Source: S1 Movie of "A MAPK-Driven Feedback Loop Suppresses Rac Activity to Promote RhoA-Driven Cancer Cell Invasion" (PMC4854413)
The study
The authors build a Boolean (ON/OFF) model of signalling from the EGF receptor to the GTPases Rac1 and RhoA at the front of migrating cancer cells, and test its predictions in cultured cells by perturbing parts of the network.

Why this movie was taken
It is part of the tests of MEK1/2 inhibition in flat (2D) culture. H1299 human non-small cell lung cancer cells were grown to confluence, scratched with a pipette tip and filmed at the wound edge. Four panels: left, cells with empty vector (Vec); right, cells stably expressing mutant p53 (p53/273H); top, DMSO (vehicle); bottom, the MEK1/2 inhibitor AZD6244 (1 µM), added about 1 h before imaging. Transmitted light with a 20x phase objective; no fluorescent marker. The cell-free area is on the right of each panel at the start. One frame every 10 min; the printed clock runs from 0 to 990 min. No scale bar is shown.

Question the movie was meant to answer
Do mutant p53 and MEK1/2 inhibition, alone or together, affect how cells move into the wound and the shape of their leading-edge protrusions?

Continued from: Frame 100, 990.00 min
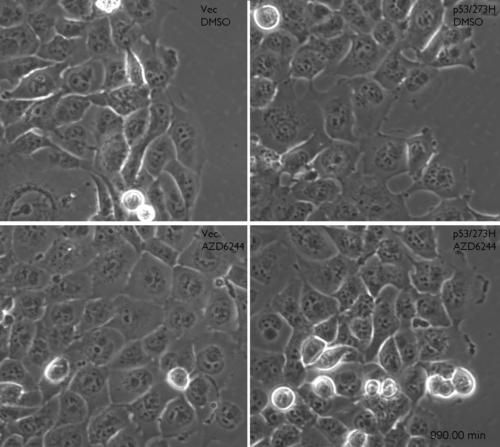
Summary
H1299 cells invade a wound by coupling front protrusion, normally Rac1-driven, to rear contraction and contact control, normally involving RhoA. All four sheets carried lamellae at 0 min. By 130 min both vehicle sheets had loosened; the mutant one broke into chains, and its cells exchanged tethers and reversed or lost fronts until about 490 min. The vector vehicle sheet closed its gap by 380 min.

With AZD6244, cells advanced mostly in contact behind thin lamellae. One vector border cell separated around 520 min and divided by 590 min; a daughter crawled back, drawing a thin bridge to its sister, and touched the sheet by 690 min. Mitotic rounding, division and respreading occurred from the start and dominated shape changes after about 490 min, and much contraction I first called migratory proved mitotic. By 990 min the mutant vehicle sheet had largely resealed.

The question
Partly. MEK1/2 inhibition did not stop advance: over 990 min the mean edge moved roughly 3.5 cell widths in vector vehicle, 2.5 in mutant vehicle and just over 4 in each inhibited sheet. The inhibited fronts were no faster up to 380 min, but kept a steady pace while both vehicle fronts slowed. Inhibited cells mostly kept broad, thin lamellae within cohesive sheets, whereas mutant vehicle cells showed separate ruffled fronts, tapered bodies and tails (380 and 450 min). Mutant p53 with drug looked more like the inhibited vector sheet than mutant vehicle. In a companion movie, mutant cells with another MEK inhibitor also stayed cohesive, but opened gaps and shed single cells when Eps8, part of a Rac1-activating complex, was silenced. In other work mutant p53 increases RCP-dependent delivery of integrins and EGF receptor, with Akt–RacGAP1 activation downstream, and MET-driven scattering with raised ERK signalling (PMC9231559). MEK inhibition may therefore favour Rac1-driven lamellae over contraction and scattering. However, the mutant vehicle sheet began looser and farther forward, each condition is one field, and division confounds shape. An independent p53 effect, or an interaction, is unproven, and this movie does not measure Rac1 or RhoA activity.

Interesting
1. Mitotic timing varied. Inhibited mutant cells took about 170 min (760 to 930 min) and apparently 230 min (390 to 620 min) from rounding to division, but mutant vehicle cells took about 70 and 150 min, and one small inhibited vector cell stayed round from about 330 min to the end. Cell-specific spindle-checkpoint delay is plausible for those that divided, poor attachment or arrest for the last; a drug effect is uncertain. Test with H2B-fluorescent protein, many timed divisions and an Mps1 inhibitor.

2. Mutant vehicle cells swapped front and rear within 20 to 30 min, one by 290 min after meeting chain neighbours and one by about 420 min near a flat cell. Contact-triggered repulsion, with Rac1 and RhoA swapping ends, is possible, with moderate-to-low confidence; in H1299 cells, scattering after HGF needs RCP and EphA2 (PMC5355957). Test with Rac1 and RhoA FRET sensors, controlled collisions, and EphA2 or ROCK inhibition.

3. At 990 min a very flat, apparently oversized cell lies behind the vector vehicle front, with a scalloped ring around its central region that came into view from about 820 min. It could be polyploid after failed division or simply overspread, and the ring could be a dorsal ruffle or the cell's own ruffling margin facing a gap; confidence is low. Test with DNA-content staining, lineage tracking and actin imaging.

